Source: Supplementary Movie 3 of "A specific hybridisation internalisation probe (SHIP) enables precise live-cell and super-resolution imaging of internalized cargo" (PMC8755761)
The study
The authors test, for microscopy, a probe assay meant to separate internalised from surface-bound cargo. Their model is antigen uptake through the B cell receptor (BCR) in A20 D1.3 mouse B lymphoma cells expressing an IgM BCR. Anti-IgM antibody acts as surrogate antigen. It carries a fluorescent single-stranded DNA probe (ATTO-FIP-IgM); a complementary DNA quencher probe (QP), added to the medium, is designed to darken the probe it can reach outside the cell.

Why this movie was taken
It shows particle tracking (TrackMate) on one live cell on a fibronectin-coated dish, labelled on ice with both antibodies, then kept at 37 °C for about 20 min before recording. All frames are after QP addition. Left: Alexa Fluor 488 anti-IgM, not targeted by QP. Right: ATTO-FIP-IgM. Fluorescence is greyscale; coloured lines are computed tracks, blue for shorter and red for longer. Spinning disk confocal, one slice, one frame every 5 s (stated for the source recording). No clock or scale bar is visible.

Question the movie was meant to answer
Where is antigen signal seen in each channel after quencher addition, and how well can individual spots be followed over time?

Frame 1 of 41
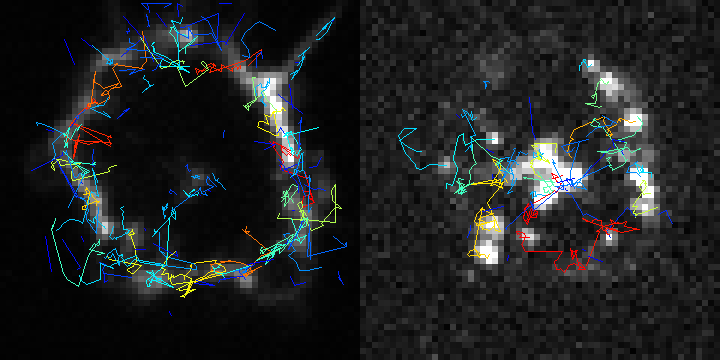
This A20 D1.3 B cell has been gathering antigen through its BCR. When anti-IgM binds and crosslinks surface IgM, the receptors normally signal, cluster and enter the cell, best known by clathrin-mediated endocytosis, with a clathrin-independent, endophilin A2 route also used after antigen binding (PMC8419706). The vesicles then carry antigen inward along the cytoskeleton to endosomes that process it for MHC II presentation. Both antibodies follow this route, but the quencher should reach only the ATTO-FIP probe still outside, so the remaining ATTO-FIP signal should mark internalised antigen.

After roughly 20 min at 37 °C, much antigen is still on the surface: Alexa 488 anti-IgM outlines the plasma membrane, densest along one flank, with a thin extension leaving the cell there, rounded bleb-like loops elsewhere, and only faint signal inside. ATTO-FIP-IgM largely lacks this outline and instead shows a bright central cluster, where Alexa 488 also has its weak interior patch, plus scattered smaller spots. The cluster is probably pooled endosomes; in this cell line internalised antigen is known to gather in a perinuclear cluster over about 30-60 min, after an early stage in peripheral endosomes (PMC10649364), but no organelle marker confirms either here. An arc of ATTO-FIP spots follows the antigen-rich flank; these could be newly formed vesicles beneath the membrane or incompletely quenched surface clusters. The tracks already span many time points, so they don't show movement in this frame, and some long straight steps may be linking errors between neighbouring vesicles.

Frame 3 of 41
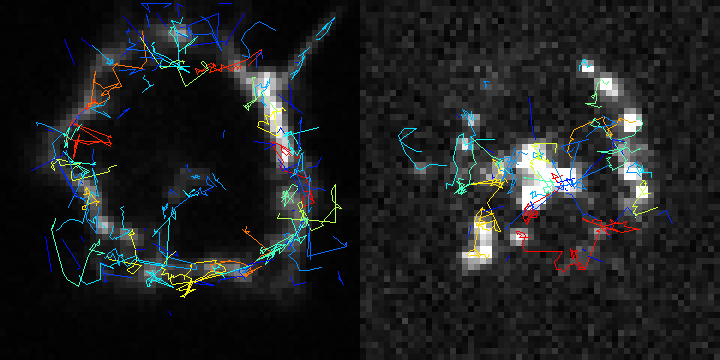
Over these 10 s the cell holds its overall antigen distribution while a few small antigen carriers shift inside it. The plasma membrane keeps its Alexa 488 anti-IgM outline and dense flank, so no visible fraction of the surface pool is cleared, which fits uptake being a process of minutes.

The central ATTO-FIP-IgM cluster stays in place and only its edges reshape, as expected if several endosomes are tethered together there, probably by microtubule motors. Near the lower-left membrane, two separate ATTO-FIP spots close up into one elongated body; they may be docking or fusing, or merely overlapping below the resolution limit. Single small spots are less stable: one beside the cluster is gone within 5 s as another appears farther out, and one on the far side dims. Vesicles probably move out of this thin slice, so a link between such spots is uncertain. The flank arc stays put, overlapping the Alexa 488-rich membrane, which still leaves its inside-or-outside status open.

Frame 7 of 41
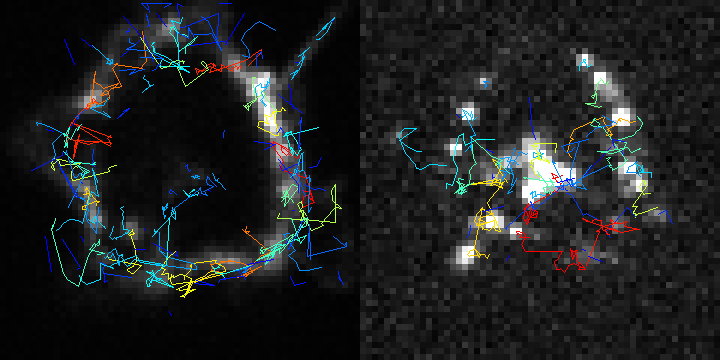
Antigen carriers keep shuffling inside the cell over these 20 s while the central ATTO-FIP-IgM cluster holds its position, changing only at its edges. The two spots I described as possibly docking now separate cleanly, to almost 2 µm, and the inner one shifts toward the cluster, so their contact was transient or only optical overlap, not fusion. On the side opposite the antigen-rich flank, two neighbouring spots first draw to about 0.7 µm apart, then separate to about 1.6 µm in the last 5 s as one slips along the side of the cell. These are probably vesicles on cytoskeletal tracks, and they are slow enough to follow between frames.

Along that side a faint ATTO-FIP spot creeps past the cell edge, where a rounded bulge with weak Alexa 488 signal now spreads outward, probably a bleb or membrane ruffle; the spot could lie within it or be surface antigen that escaped quenching.

The upper part of the antigen-rich flank draws slightly inward, and its ATTO-FIP spots shift with it. They are therefore probably coupled to the membrane or cortex, though joint movement cannot tell which side of the membrane they occupy.

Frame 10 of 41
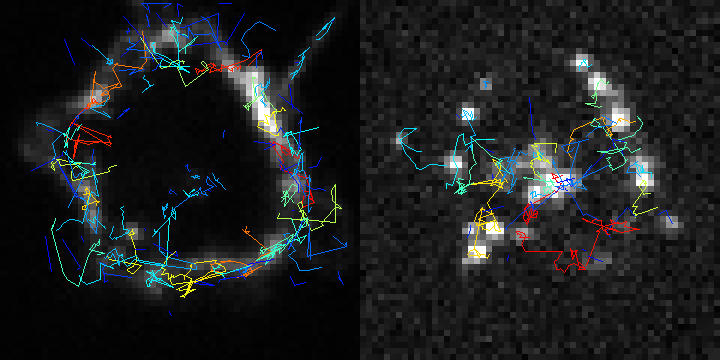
The central endosome pool is fading from view: its ATTO-FIP-IgM signal falls stepwise by nearly half over these 15 s, most strongly in its upper and lower-left arms, leaving a dimmer core on the side facing the antigen-rich flank. The weak Alexa 488 patch at the same place fades with it. A quencher or acidity effect on one dye is therefore unlikely, and peripheral spots stay bright, which argues against general bleaching. The endosomes have probably moved out of the thin slice together, though some may have spread apart; no carrier can be followed leaving, so the loss does not show antigen degradation or recycling. This revises my picture of a cluster changing only at its edges.

The vesicle opposite the antigen-rich flank keeps travelling away from its neighbour in short steps, roughly parallel to the membrane rather than inward. The lower-left pair draws close again, mainly because the outer spot moves in, consistent with repeated contact without demonstrated fusion. The inner spot also carries bright Alexa 488, so it holds both antibodies.

The upper flank's ATTO-FIP spots again edge inward with the Alexa 488-rich membrane, supporting coupling. At the lower flank the membrane carries a rounded bleb, and an ATTO-FIP spot brightens beside it, up to about 1 µm outside the main membrane line. It may be a vesicle within the bleb or residual surface antigen.

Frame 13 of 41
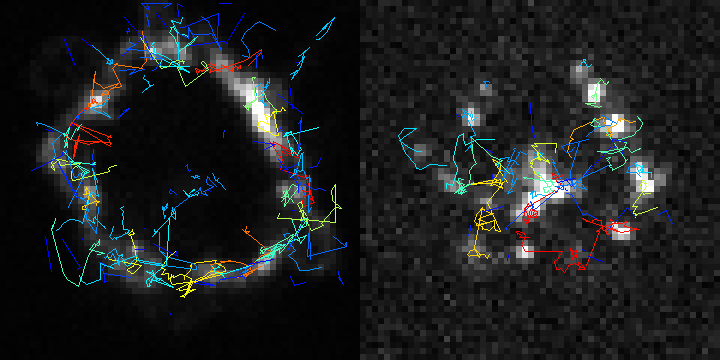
The central endosome pool nearly drops out of the slice, falling to about a tenth of its earlier signal, and then begins to return within 5 s, about as bright as at the start of this interval and stretched toward the lower-left side of the cell. The Alexa 488 patch there disappears and starts to come back with it. Loss and recovery of both labels together, this fast, make antigen degradation or a change in one probe unlikely: the endosomes probably moved vertically through the thin plane. At their return the lower-left pair fades almost completely and a spot below the cluster brightens, so those identities cannot be linked securely.

Near the lower end of the antigen-rich flank, an ATTO-FIP-IgM spot appears well inside the position of the spot seen earlier beside the bleb, then shifts farther inward. It may be a newly internalised carrier, but the first jump is large and its brightness dips on the way.

The cell surface is being remodelled at the same time. The thin extension on the flank vanishes from the slice within 5 s, the top of the cell draws inward, and a round bleb stands out on the upper side. Opposite the flank, the Alexa 488-labelled bulge retracts and its ATTO-FIP spot moves inward with it. This supports the spot belonging to the bulge, though not on which side of its membrane.

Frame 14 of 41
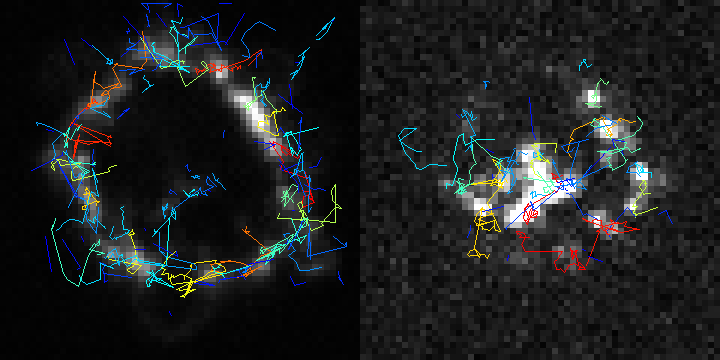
The cell changes shape as the central endosome pool comes back: its plasma membrane outline rounds up and shrinks by roughly a tenth, and Alexa 488 on the lower-left membrane brightens by more than half. In the same 5 s the pool's ATTO-FIP-IgM signal more than doubles, forming a continuous, branched body that reaches both toward the top of the cell and farther lower-left, and the interior Alexa 488 patch returns with it. Five seconds is too short for this much new uptake, and no carriers can be seen converging. The pool has therefore probably moved further into the thin plane, perhaps because the rounding cell shifted its contents. The spots on the upper far side fade at the same time, as a slight tilt or shift would produce.

Beside the pool, a spot that was barely visible 5 s earlier brightens about 1 µm from where the inner member of the lower-left pair had been, while the spot below the pool vanishes and a faint one shows to its side. The tracks bridge that last gap with a long jump, so identity there is doubtful.

The carrier near the lower flank dims and splits into two weaker spots, the brighter lying farther inward; this could be fission or two vesicles resolving. At the bottom of the cell, the plasma membrane pushes out a thin, rounded Alexa 488-labelled loop, probably a bleb, without ATTO-FIP signal above background.

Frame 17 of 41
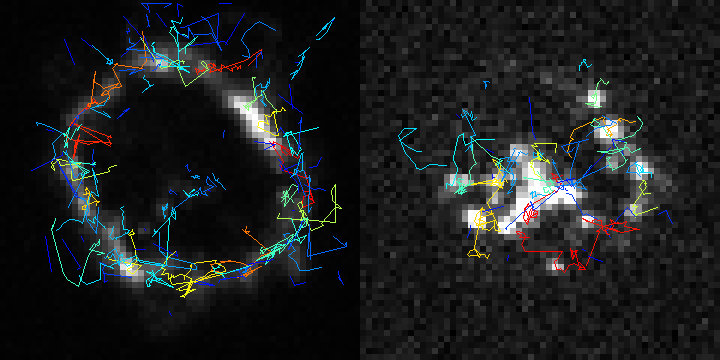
The central endosome pool stays in the slice and keeps its branched ATTO-FIP-IgM form over these 15 s. One branch reaches farther lower-left, ending in a bright knob, while the neighbouring carrier brightens and shifts slightly outward. This may be tubulation or endosomes lining up along shared tracks, but the two stay about 1.4 µm apart with a dark gap between them, so no contact or exchange of antigen is shown.

Below the pool, a faint antigen spot brightens steadily and creeps toward the bottom membrane. It could be a vesicle heading outward as well as entering the plane, so not every carrier moves inward; recycling is not shown.

At the lower flank only the inner of the two weak spots is distinct now, after dimming and recovering, which leaves my fission suggestion unsupported.

The plasma membrane gathers a brighter Alexa 488 patch at lower left, probably clustered or folded surface BCR. It has no matching ATTO-FIP spot, as expected if the quencher reaches this antigen. The bottom loop shrinks and blurs, consistent with a retracting bleb.

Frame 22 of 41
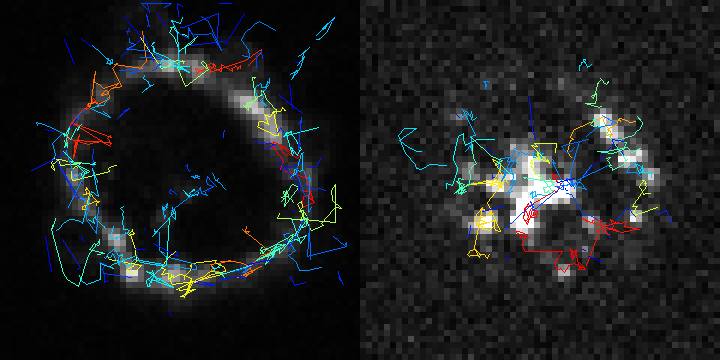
Along the antigen-rich flank, two ATTO-FIP-IgM spots draw together: the uppermost slides down beside the membrane, slowly at first and then in a larger last step, until it joins its neighbour as one elongated body. They could be vesicles docking or cortex-linked clusters carried together; fusion cannot be told from overlap. The membrane's Alexa 488 patch there dims over these 25 s, with no matching gain inside the cell. Lateral spreading of surface BCR, membrane leaving the thin slice or bleaching is likelier than a burst of uptake.

The central pool loses its lower-left knob within 5 s while the neighbouring carrier stays bright and separate, so there is no evidence of antigen transfer between them. The pool then rearranges into a denser body pointing toward the bottom. The spot near the bottom membrane only flickers and drifts slightly, weakening my suggestion of outward transport. The thin Alexa 488-labelled loop below has flattened into the cell edge, completing the retraction.

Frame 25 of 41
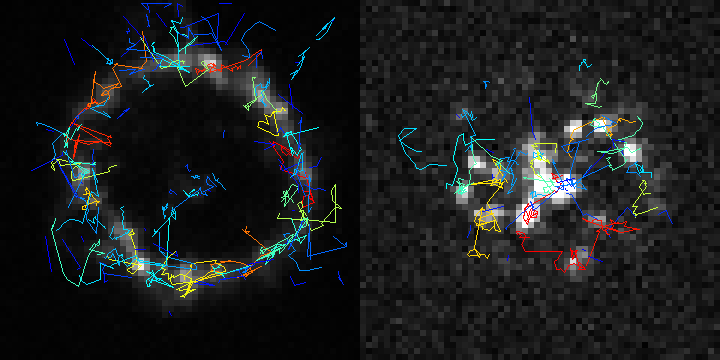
The two flank carriers that had joined now part: the elongated ATTO-FIP-IgM body compacts and shifts inward, then in the last 5 s resolves into two spots, one well inside the Alexa 488-outlined membrane. Their joining was therefore not lasting fusion, unless this is fission. The inner spot is the best candidate so far for internalised antigen leaving the flank, probably a vesicle released from the cortex, though a single step cannot exclude another vesicle entering the slice.

Farther down the flank, one spot tightens while the lowest fades out. Opposite it, two spots sharpen as the carrier beside the central pool dims, and the pool itself narrows. Such mixed gains and losses suggest endosomes crossing the thin plane rather than bleaching or degradation.

At the surface, Alexa 488 on the flank fades further while a patch near the top of the cell brightens, and the lower-left membrane draws slightly inward. Surface BCR is probably redistributing as the cortex deforms; uptake is not needed to explain it.

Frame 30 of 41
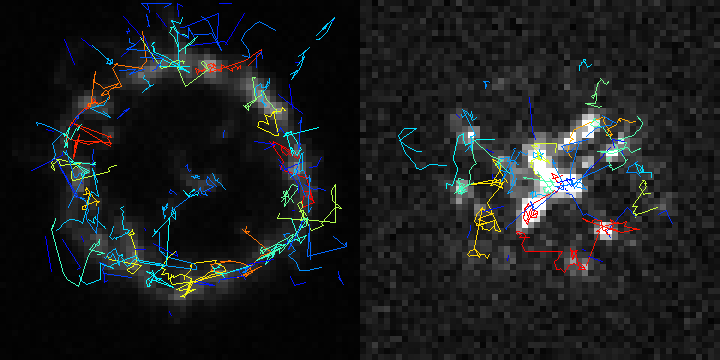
Antigen carriers on the flank side now move inward and partly line up with the central endosome pool, though none is seen delivering its load. One ATTO-FIP-IgM spot leaves its place near the membrane and advances about 1.5 µm over about 15 s, stretching toward the pool. It then dims and breaks into weaker spots, the brighter lying back toward the flank. This back-and-forth fits a vesicle pulled by opposing motors, or several vesicles crossing the slice. The two carriers above it, which had just parted, draw into one bar pointing at the pool, so my idea that the inner one was being released is weakened. A faint Alexa 488 patch at the bar's position, more than 1 µm inside the membrane outline, supports internalised antigen.

The pool itself fills in and regains a continuous lower-left arm. Opposite the flank, one carrier glides steadily along the membrane before slowing. The lower-flank spot brightens abruptly, probably entering the slice.

Surface Alexa 488 dims at lower left while Alexa 488 inside the cell rises by about a third, in step with the ATTO-FIP pool. Gradual uptake could contribute, but the joint gain also fits the pool moving farther into the slice, and the movie cannot separate the two.

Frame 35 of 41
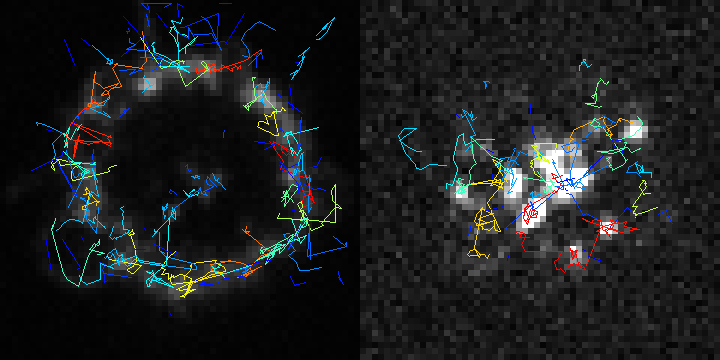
The cell is moving antigen carriers in both directions rather than sending them all to the central pool. On the antigen-rich flank, the ATTO-FIP-IgM bar that pointed at the pool breaks up and a neighbouring spot brightens. A single compact spot then remains and steps outward over the last 10 s to within about 0.5 µm of the Alexa 488-outlined membrane. This weakens my reading of the bar as inward delivery; a vesicle may be pulled back toward the cortex, but exchange between neighbouring spots makes its identity uncertain.

On the opposite side, a faint spot inside the cell strengthens, shifts inward over about 10 s and then brightens beside the pool, where it stays. It is probably a carrier arriving and pausing there, though part of the gain may come from entering the slice. A dark gap persists, so no fusion is shown.

At the surface, a round bleb about 2.5 µm across springs from the lower-left membrane within 5 s, as expected when membrane lifts off the actin cortex under internal pressure. Its rim carries Alexa 488 but no ATTO-FIP above background, fitting surface antigen whose probe is quenched. An Alexa 488 patch near the top sharpens, also without a matching ATTO-FIP spot, probably clustered or folded surface BCR.

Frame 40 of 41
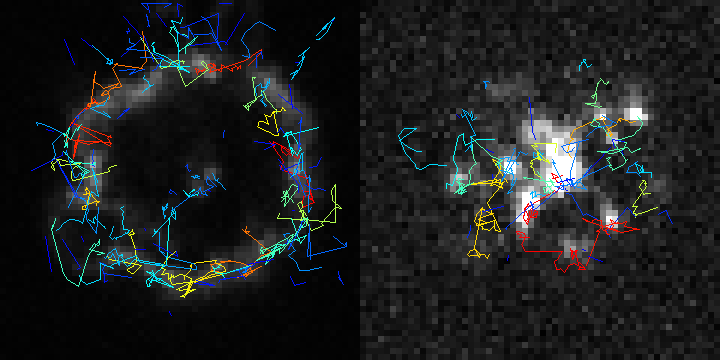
The central endosome pool is changing shape again. It loses its branch toward the antigen-rich flank and gathers into a compact ATTO-FIP-IgM body, whose upper end spreads toward the top of the cell over the last 10 s. No carriers converge on it, so endosomes probably rearranged or tilted through the slice. A weak Alexa 488 patch persists at the same place, supporting internalised antigen. The carrier beside the pool dims sharply within 10 s and only partly recovers, correcting my statement that it stays there; transfer to the pool is not shown.

The flank spot, after holding still, slips about 0.6 µm along the membrane toward the top of the cell, perhaps as a cortical carrier. The bottom spot sharpens, then within 5 s blurs to less than half its peak brightness and shifts, so it is hard to follow reliably.

The surface Alexa 488 patch at the upper side spreads into a band, probably as BCR clusters disperse or membrane unfolds. The lower-left bleb stays out but slowly weakens in the slice, and another narrow one stands at the top of the cell; both lack clear ATTO-FIP signal. In the last frame a faint ATTO-FIP haze overlaps the upper membrane as the whole interior brightens, so out-of-focus vesicles are likelier than unquenched surface antigen.

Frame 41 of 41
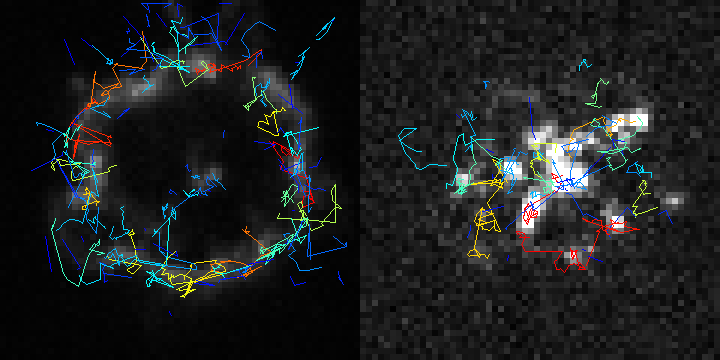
In this last 5 s the cell still shows no one-way delivery of antigen to the central endosome pool. The pool broadens at its base toward the antigen-rich flank and its upper end becomes lobed, probably as endosomes rearrange or shift through the slice. The carrier beside it brightens again yet stays separate, so its earlier dimming was not antigen transfer. At the upper flank, two ATTO-FIP-IgM spots merge into a bar just inside the membrane; similar contacts have come apart before, so fusion is not shown.

A new faint spot appears about 0.6 µm outside the flank membrane line, where a dim Alexa 488-labelled bleb bulges. It may be surface antigen that escaped quenching or a vesicle inside the bleb; one frame cannot settle this. The haze over the upper membrane fades, so it was not a stable pool.

Overall, Alexa 488 still marks mainly surface antigen, while ATTO-FIP reveals mostly interior carriers. Isolated spots can be followed over short stretches, but crowding and vertical movement make longer tracks unreliable.

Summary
Anti-IgM binds and crosslinks the BCR, and B cells generally internalise such antigen into endosomes for processing. At about 21 min at 37 °C, this A20 D1.3 cell still holds much antigen on its plasma membrane, outlined by Alexa 488 and densest along one flank (0 s). ATTO-FIP-IgM instead marks a central body, probably pooled endosomes, and smaller carriers, several lining that flank.

From 10 to 60 s, a rounded bulge opposite the flank spreads, then retracts; the flank draws inward together with its ATTO-FIP spots. The pool fades by 45 s, nearly disappears at 55 s, begins to return at 60 s and is full and branched at 65-80 s. The interior Alexa 488 patch fades and returns with it, and the cell rounds up and shrinks by roughly a tenth between about 60 and 65 s, so vertical movement through the slice fits better than antigen loss. Between 80 and 120 s the dense Alexa 488 flank dims by over a third without an interior gain; from 120 to 155 s interior Alexa 488 rises by over half together with the ATTO-FIP pool. From 120 to 200 s carriers move inward, outward and along the membrane. Neighbours repeatedly join and part, so fusion is never demonstrated. Blebs form and retract throughout, one springing out within 5 s at 165 s. The pool persists and is broad again at 200 s.

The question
The movie answers this partly. Location is fairly clear: Alexa 488 marks mainly the plasma membrane (about nine-tenths of its signal) with a weak central patch, whereas ATTO-FIP largely lacks the outline and shows a central pool and discrete spots (frames 1, 17, 30, 41). Spots at or just outside the cell edge (frames 1, 10, 41) may be internalised, inside blebs, or incompletely quenched. This movie starts after quencher addition and cannot show quenching itself. The source recording of the same cell (Supplementary Movie 2) does: within about 10 s of quencher addition the displayed ATTO-FIP outline falls to about a twentieth, and the dense flank to about a tenth, while the Alexa 488 flank and the bright central core change little.

Tracking works for isolated ATTO-FIP spots over several frames, such as the carrier opposite the flank (frames 3–10). It is unreliable in the crowded pool and when spots leave the slice (frames 10–14). Alexa 488 tracks mostly follow the continuous membrane, so they say little about vesicles.

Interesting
First, early ATTO-FIP spots line the antigen-rich flank and shift with it (frames 1–12), about 0.2–0.4 µm inside the Alexa 488 line along the upper flank, too close to tell which side of the membrane they are on. By frames 24–30, spots on that side lie about 1–2 µm inside, one with Alexa 488 beneath it, which is better evidence for internalised antigen. Antigen may enter preferentially there, or carriers may be held by cortical actin. The coupling is moderately convincing; its cause is uncertain. Imaging clathrin and actin in three dimensions, with acute actin or dynamin inhibition, would test this.

Second, the central pool comes and goes largely as one body, in both channels, yet remains branched (frames 10–17), and returns as the cell rounds up. In this cell line antigen is known to gather near the nucleus over 30–60 min, after an early stage in peripheral endosomes (PMC10649364), so this may be that cluster forming, perhaps tethered near the microtubule-organising centre. I am fairly confident about movement through the slice, but not about the tethering. Fast volumetric imaging with tubulin, Rab7 and LAMP1 markers, plus nocodazole, could decide.

Third, carriers touch and separate, and some move outward (frames 3–10, 22–25, 30–35). This may reflect brief docking, opposing motors or recycling; confidence is low, given optical overlap and identity swaps. Sparse two-colour antigen labelling, faster volumes, Rab11 imaging and motor inhibition would distinguish these.

